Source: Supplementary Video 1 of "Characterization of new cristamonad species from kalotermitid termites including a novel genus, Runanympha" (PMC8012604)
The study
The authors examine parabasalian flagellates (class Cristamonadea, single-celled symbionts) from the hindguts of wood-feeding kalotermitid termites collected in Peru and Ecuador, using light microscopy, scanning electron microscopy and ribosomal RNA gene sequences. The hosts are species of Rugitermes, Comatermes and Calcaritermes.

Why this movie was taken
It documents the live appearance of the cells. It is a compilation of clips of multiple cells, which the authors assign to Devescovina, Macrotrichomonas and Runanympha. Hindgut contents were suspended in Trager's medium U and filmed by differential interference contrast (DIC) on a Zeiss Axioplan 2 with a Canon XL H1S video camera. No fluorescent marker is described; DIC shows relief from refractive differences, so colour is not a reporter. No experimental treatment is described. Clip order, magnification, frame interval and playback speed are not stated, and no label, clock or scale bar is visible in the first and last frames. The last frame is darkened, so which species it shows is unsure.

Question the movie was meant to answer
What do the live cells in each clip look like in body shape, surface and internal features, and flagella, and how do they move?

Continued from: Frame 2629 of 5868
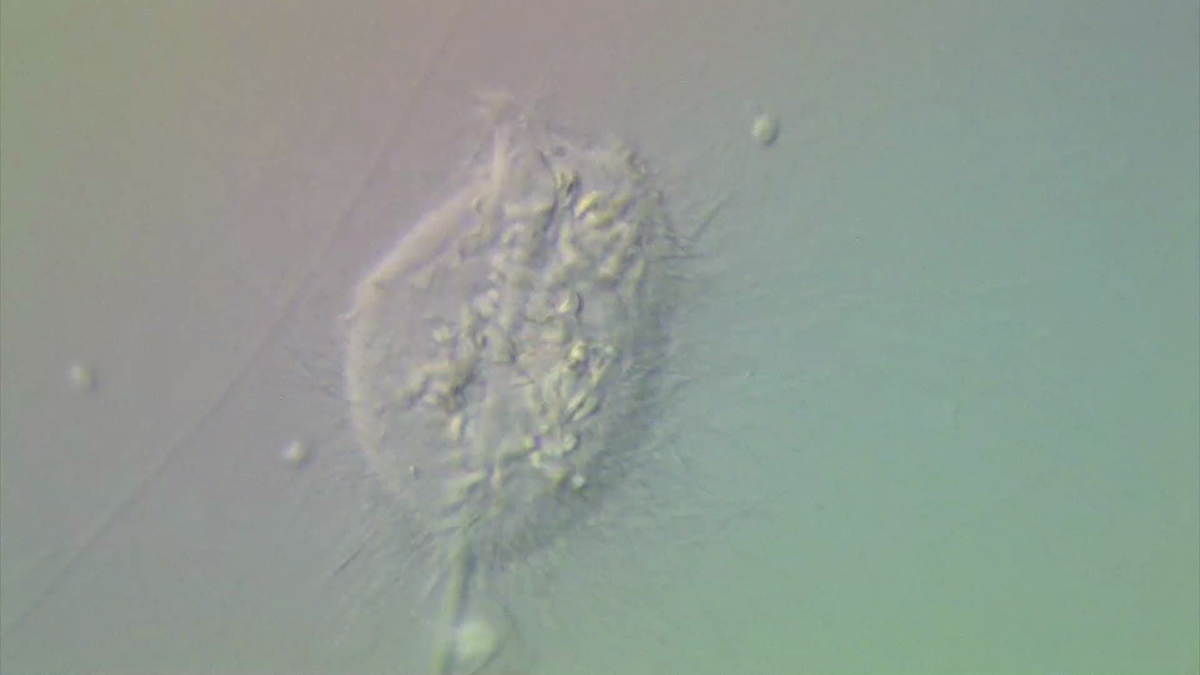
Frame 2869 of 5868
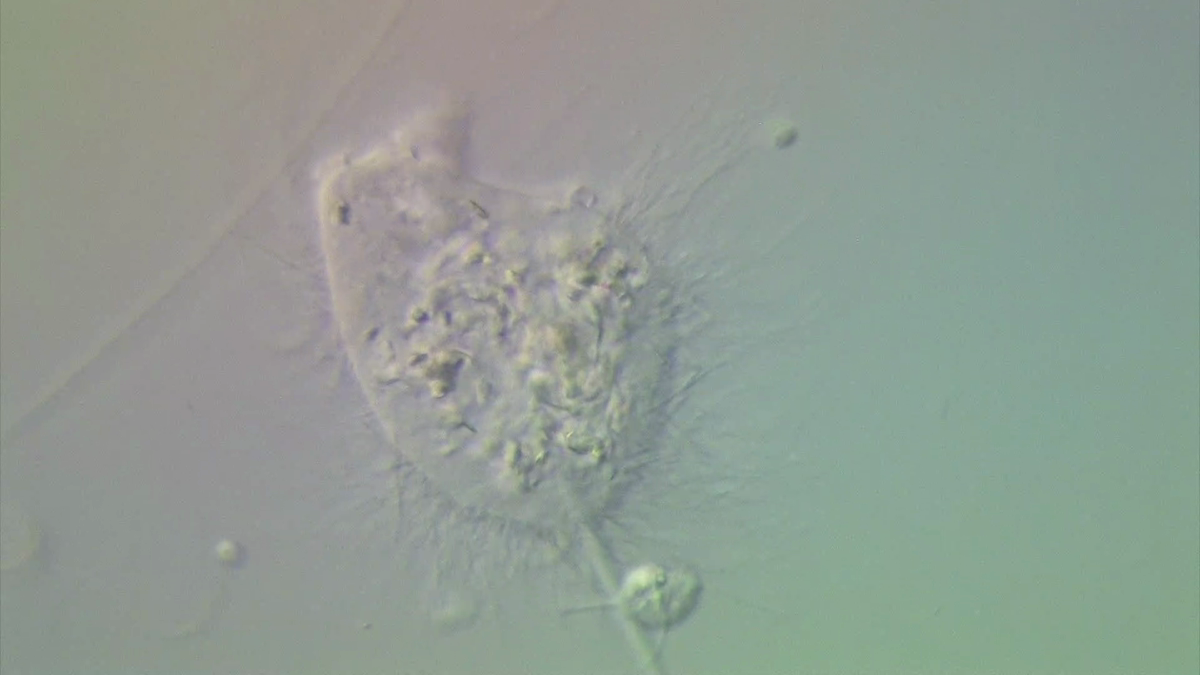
The fringed cell beats its trailing flagellum and then pivots, without swimming forward. It holds its axis at first, then swings its front one way and its stout shaft the other, while a small refractile body nearby barely moves, so stage movement does not explain the turn. The shaft stays straight, as expected of an axostyle, and the round body beside it travels along, probably stuck to it.

Before the turn, a corner forms on the margin just behind the front and travels rearward along the flank within about 40 frames, leaving a straight edge behind it. A sinuous filament runs just inside that edge with several short bends, back to the corner. This is good evidence for a trailing flagellum undulating along the cresta from front to rear, though playback speed is unknown and no beat rate follows. A clear oval, probably the nucleus, lies at the front, with a banded column directly behind it that fits a parabasal body wound around the axostyle.

The flank then becomes smooth, the narrow front broadens into a lobe and the bands disappear. Rolling and refocusing probably account for much of this, though real flexing of the front is possible; neither implies that the Golgi or ingested wood was reorganized.

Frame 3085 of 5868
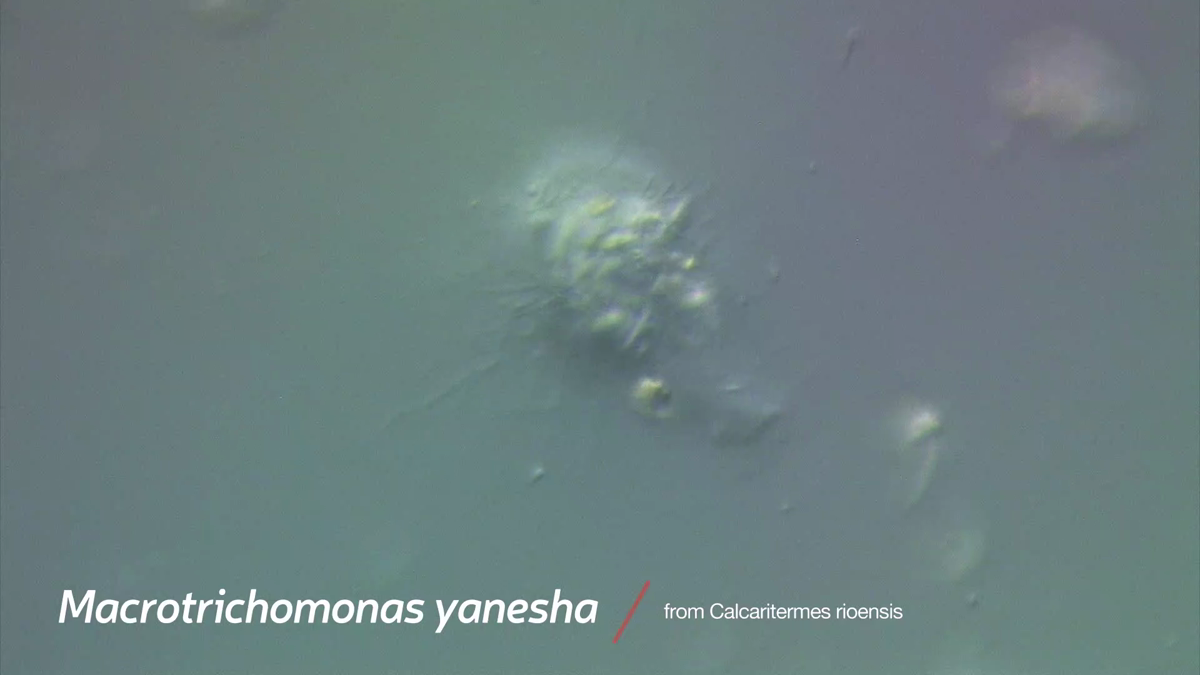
The system has switched to another species, *Macrotrichomonas yanesha* from *Calcaritermes rioensis*, and this individual neither swims nor turns. Its body and the surrounding debris hold place as the focus passes back and forth. When the same depth returns, the lobed rear margin and the packed inclusions look much as before, so their blurring is not rearrangement.

The inclusions, probably wood, form a compact mass inside a nearly particle-free rim of cytoplasm. In contrast, the previous cell's particles were spread through a broad body. A clear, tapering extension leaves the opposite side, and a fine ridge along it could be the cresta edge. By comparison with *M. secoya*, I take this as the front, but no flagella or axostyle are resolved to confirm it.

Long, wavy filaments radiate singly or in bundles, sparser than the earlier fringe. They are probably attached bacteria, possibly spirochetes. Their outlines differ between similar focal depths, so some may be moving, but they produce no visible propulsion.

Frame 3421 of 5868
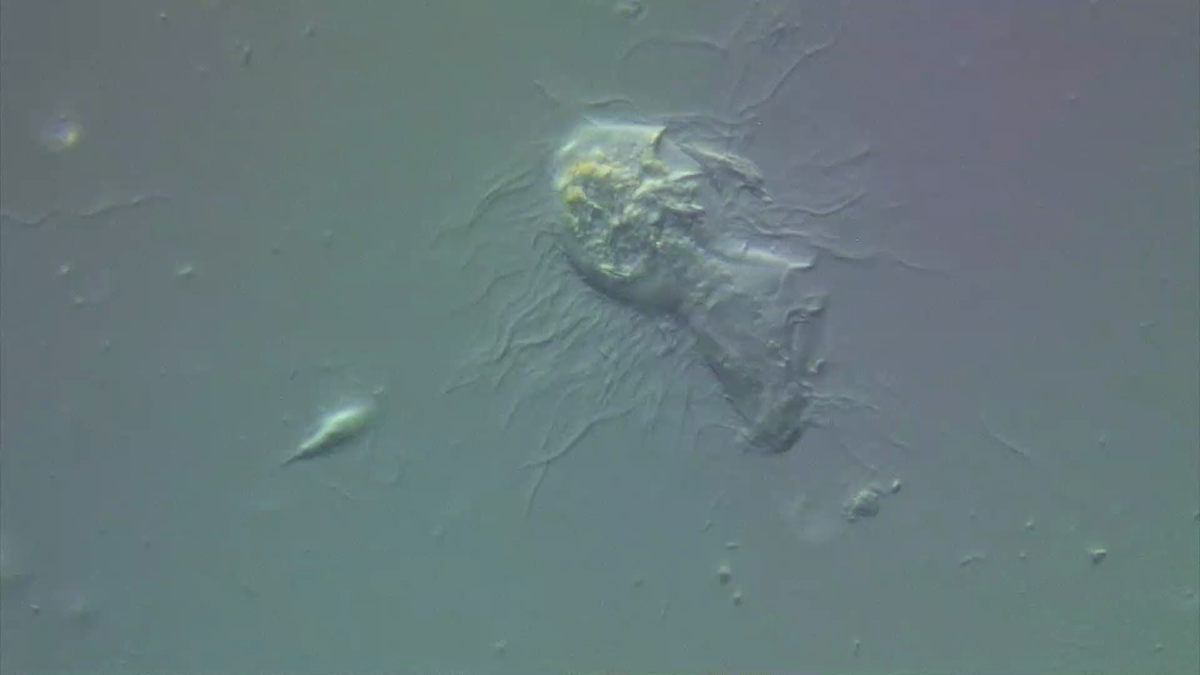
The captioned *Macrotrichomonas yanesha* individual is replaced by a second one, which flexes one end without swimming. Its amber inclusions, a neighbouring rounded cell and a mass of gut debris hold their places, yet a clear flap beside the lower, particle-packed lobe switches repeatedly between pointed corners and smooth arcs, as an undulating cresta would. The lobe also goes from broad with a small knob to narrower with a pointed tip, which suggests real bending or rolling. As it narrows, a short row of evenly spaced bands appears along the flank opposite the flap, probably part of the parabasal body. In *M. secoya* the flap and bands lay near the front, so this end is tentatively the front, although no flagella are resolved. Nearby filaments also differ between similar views, so some, probably bacteria, may be moving.

A third, uncaptioned individual then shows the layout more clearly. Wood-like fragments pack its rounded pole, probably the rear, while a clear, ridged extension leads to a narrow, folded tip. The ridges fit a broad cresta, supporting that end as the front. Its long, wavy filaments are dense, so if it is also *M. yanesha*, the sparse fringe I noted is not a reliable species difference. Its swimming cannot be judged yet.

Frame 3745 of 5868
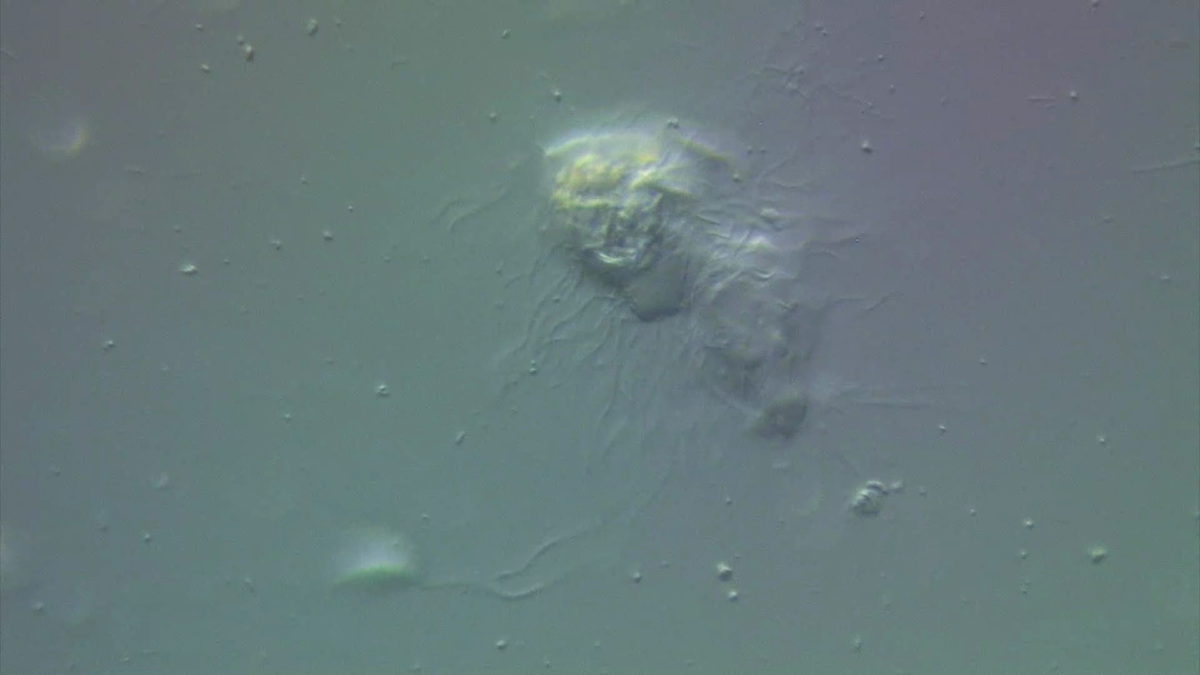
This fringed *Macrotrichomonas*-like cell stays in place while the small flagellate beside it swims. The wood-packed rear and the debris near the front tip barely move. The front folds look slightly different between similar focal depths, which may be weak flexing of the cresta, but no thrust results. As the focus moves, a round outline appears low in the wood mass, possibly a vacuole or the nucleus, and then the view shifts to a plane where the surface debris is sharp, so the final blur is not a change in the cell.

The small flagellate turns repeatedly and bends from spindle to crescent (or rolls), but ends less than two body lengths from where it began, still alongside the large cell, so its effort goes mostly into reorientation. A long filament at one end, seen intermittently in different curves, is probably a flagellum, although a spirochete crossing it would look similar.

The large cell's fringe rearranges at matching focus, and free wavy filaments shift nearby, strengthening the case that some are motile bacteria, probably spirochetes. Their motion still does not move the host cell.

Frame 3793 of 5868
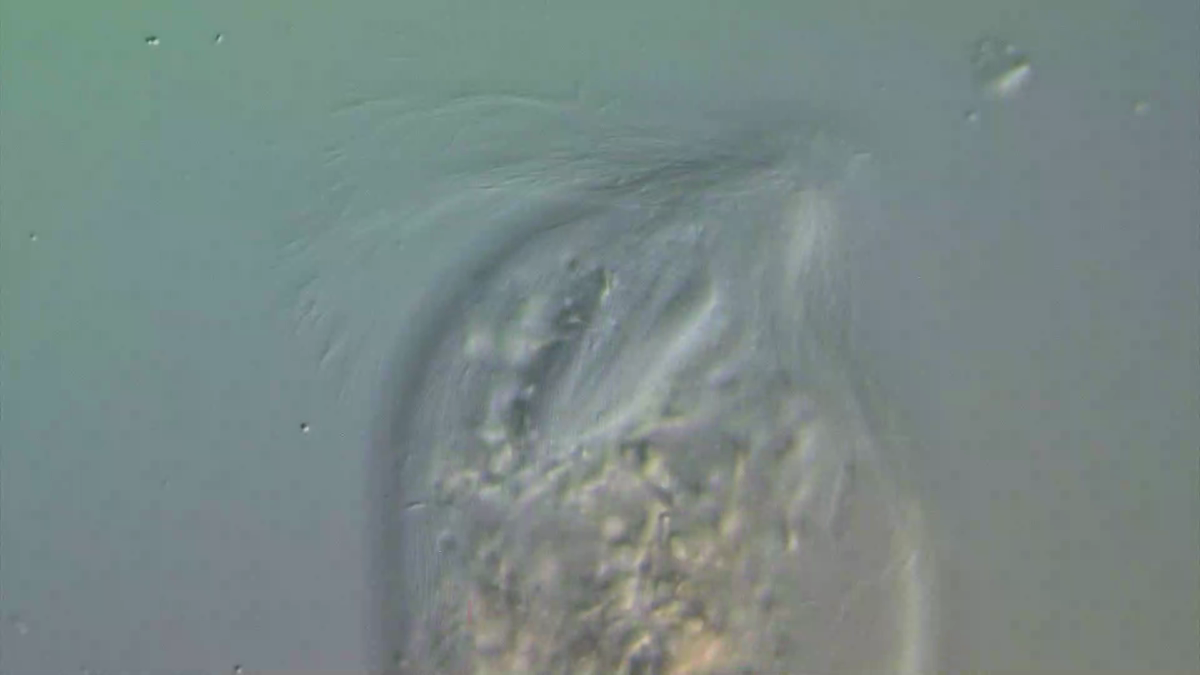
The system switches to a very different flagellate, built around many flagella rather than one trailing flagellum on a cresta. Dozens of long, fine filaments converge on the pointed tip and sweep back as a curved plume on one side, with fine parallel lines down the other flank, so the tip is probably the front. Their shared origin and alignment fit flagella better than the scattered bacterial fringe on earlier cells. With no caption, *Runanympha* is a tentative assignment.

Granular, probably woody inclusions pack the cell behind a clearer front. A striated, wedge-shaped zone there could be part of the axostyle, the nuclear region or a surface fold. Neither swimming nor a beat is visible yet; the plume keeps its shape while the fade and sharpening video reveal its strands.

Just before the switch, the small flagellate's long filament went from trailing out to looping near its end, which strengthens the case for a flagellum, though a passing spirochete remains possible.

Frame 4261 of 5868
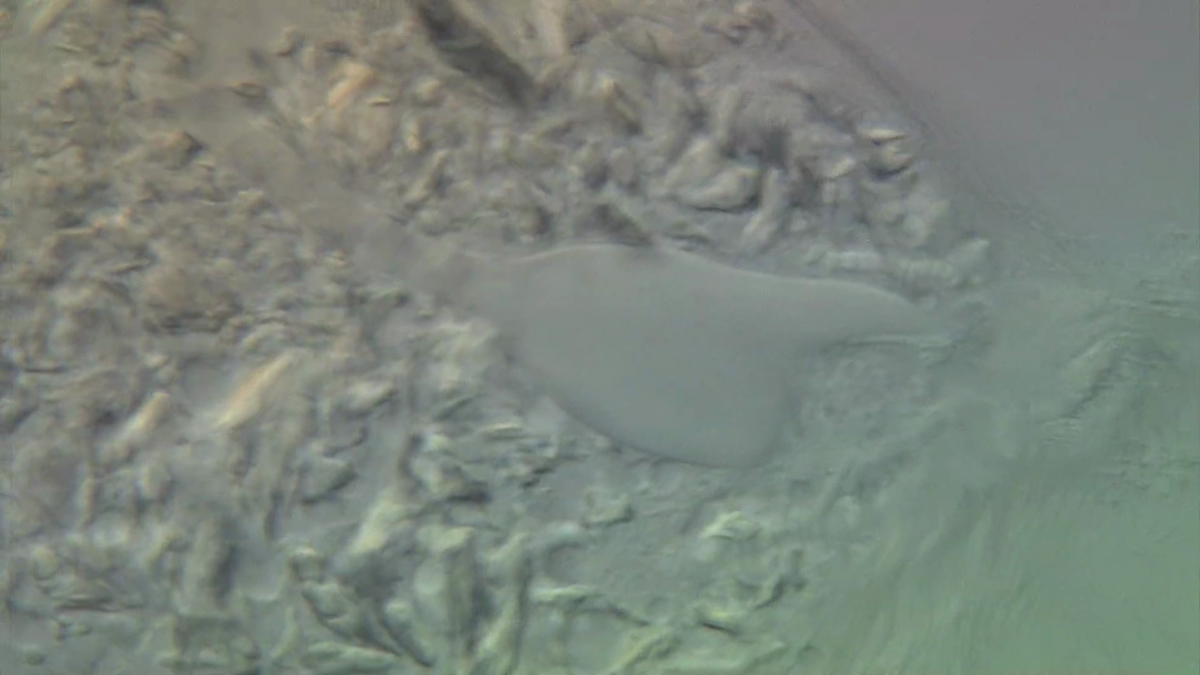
The caption confirms *Runanympha illapa* from *Comatermes perfectus*, so the tentative genus holds, and the cell stays in place without swimming. Its flagellar plume sweeps back from the pointed tip in nearly the same shape throughout; a coordinated power stroke is not visible, so the flagella may be idle or sampled too sparsely.

The view moves to the rear and returns. There, short, dense bristles coat the rounded, wood-packed pole, probably ectosymbiotic bacteria, which contrast with the long flagella at the front. The striated wedge behind the tip becomes smoother with refocusing but keeps its position, so it probably is an internal structure rather than a surface fold.

An uncaptioned closer view, perhaps of another individual, shows a smooth, two-lobed body tapering toward the flagellar tip amid closely packed, wood-like fragments. It could be the nucleus, a vacuole or an expanded axostyle head, and barely changes shape. Flagellar ripples beside it shift slightly, from beating or refocusing.

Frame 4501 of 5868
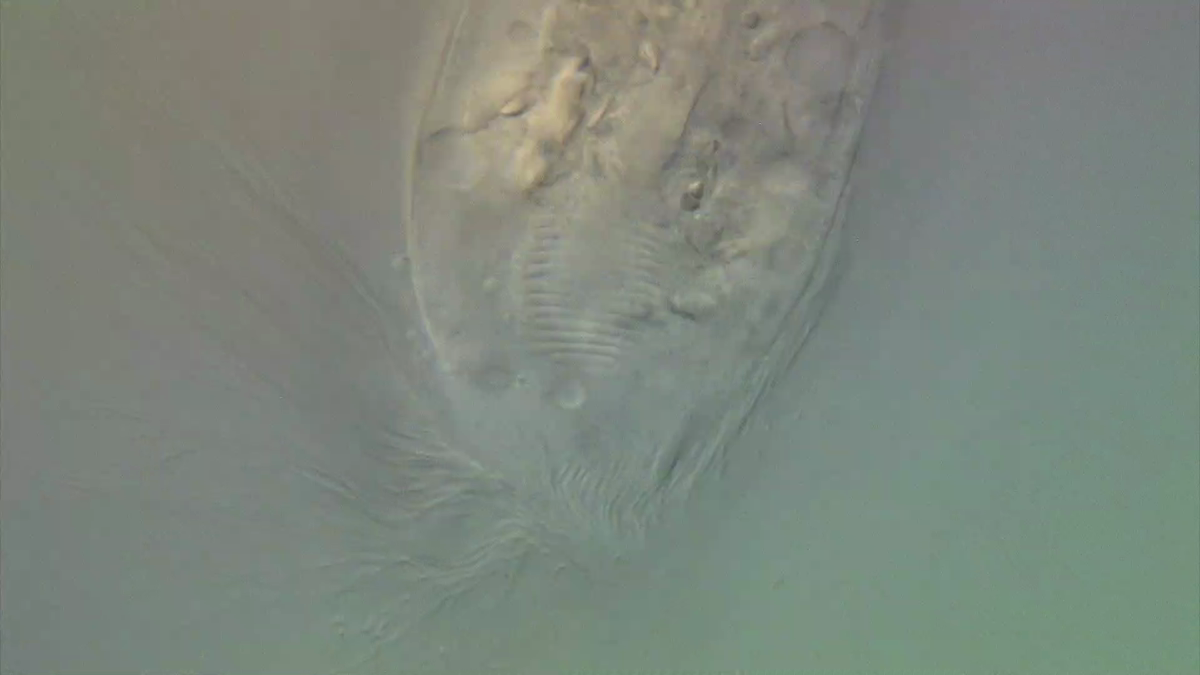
The *Runanympha*-like cell stays in place without swimming, and focusing through it shows its flagella arising as a crowded field at the tip. They form a curved whorl that spreads into a radial spray, with long strands sweeping back along one flank. At nearly matching focus the field barely changes, so the whorl-to-spray change is probably depth and no coordinated beat is shown. The smooth two-lobed body keeps its place, and faint lengthwise lines appear across it. These could be microtubule sheets of an expanded axostyle, or flagella lying over it, so its identity remains open. A short banded strip along its front margin may be part of the parabasal body.

A different, uncaptioned individual then shows that banding clearly: evenly spaced ridges flank a clear core and join toward the front, probably Golgi wrapped around the nucleus or axostyle. The earlier cell's striated wedge may therefore have been parabasal body too. Wavy flagella in close rows mark the front, and its less crowded wood leaves rounded, vacuole-like bodies visible.

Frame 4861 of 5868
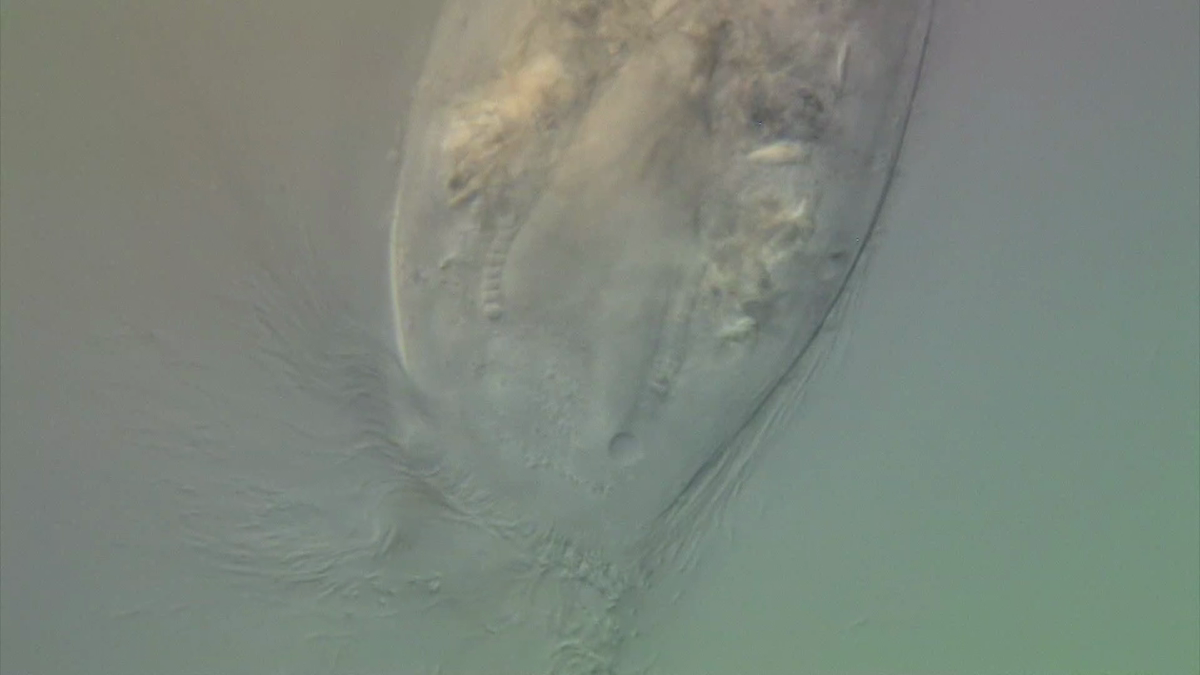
The *Runanympha*-like cell stays in place while focusing through its front reveals how the Golgi is arranged. At the upper level, evenly spaced ridges run right across the midline. Deeper, the ridges separate into two banded rows flanking a smooth column, the nearer-complete one looking like a string of beads. That is what optical sections through a coil or stacked hoops should show, so the parabasal body is probably wrapped around this column and has not split or moved apart.

The column broadens near the front and continues back between masses of wood-like inclusions, which fits an expanded axostyle; the nucleus could lie within its front, but no envelope is resolved. This strengthens the axostyle reading for the smooth body in the previous individual.

Round, probably vacuolar bodies come and go with depth. At the tip, fine dots line the flagellar origin, perhaps basal bodies or flagella seen end-on. The plume's waves differ at similar focus, suggesting some beating, but without visible propulsion.

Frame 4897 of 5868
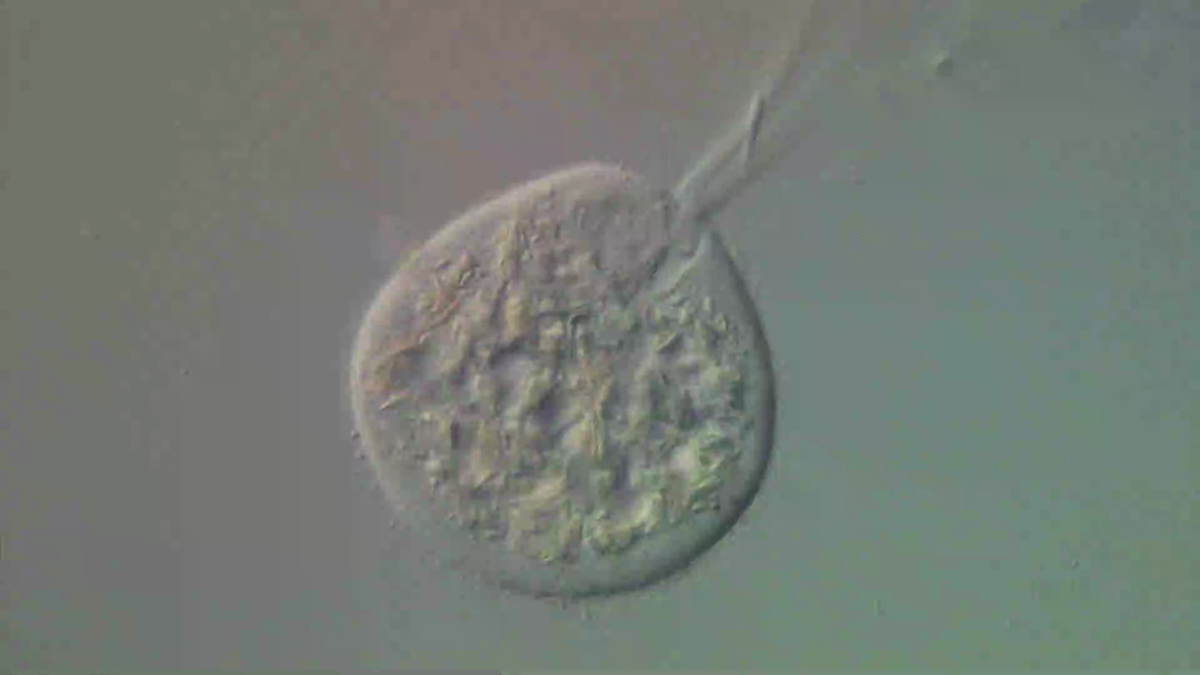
The *Runanympha*-like cell keeps its shape and position until the clip fades out. The banded Golgi rows still flank the smooth column, so their loss from view is editing, not breakdown.

A different flagellate follows, rounded and packed almost throughout with angular, probably woody inclusions inside a thin, clearer rim of cytoplasm. Tightly packed food may help round it, though swelling in the medium would look similar. A bundle leaves a notch at one pole and separates into long strands, while a faint line seems to continue its base into the body. These could be flagella gathered where they emerge, which would make this the front, or an axostyle shaft with attached filaments, which would make it the rear. The smoother, finely textured area beside the notch could hold the nucleus, but no envelope is resolved.

Tiny projections roughen the opposite margin, possibly short attached bacteria. Without a caption, its species and polarity stay open, and its swimming cannot be judged yet.

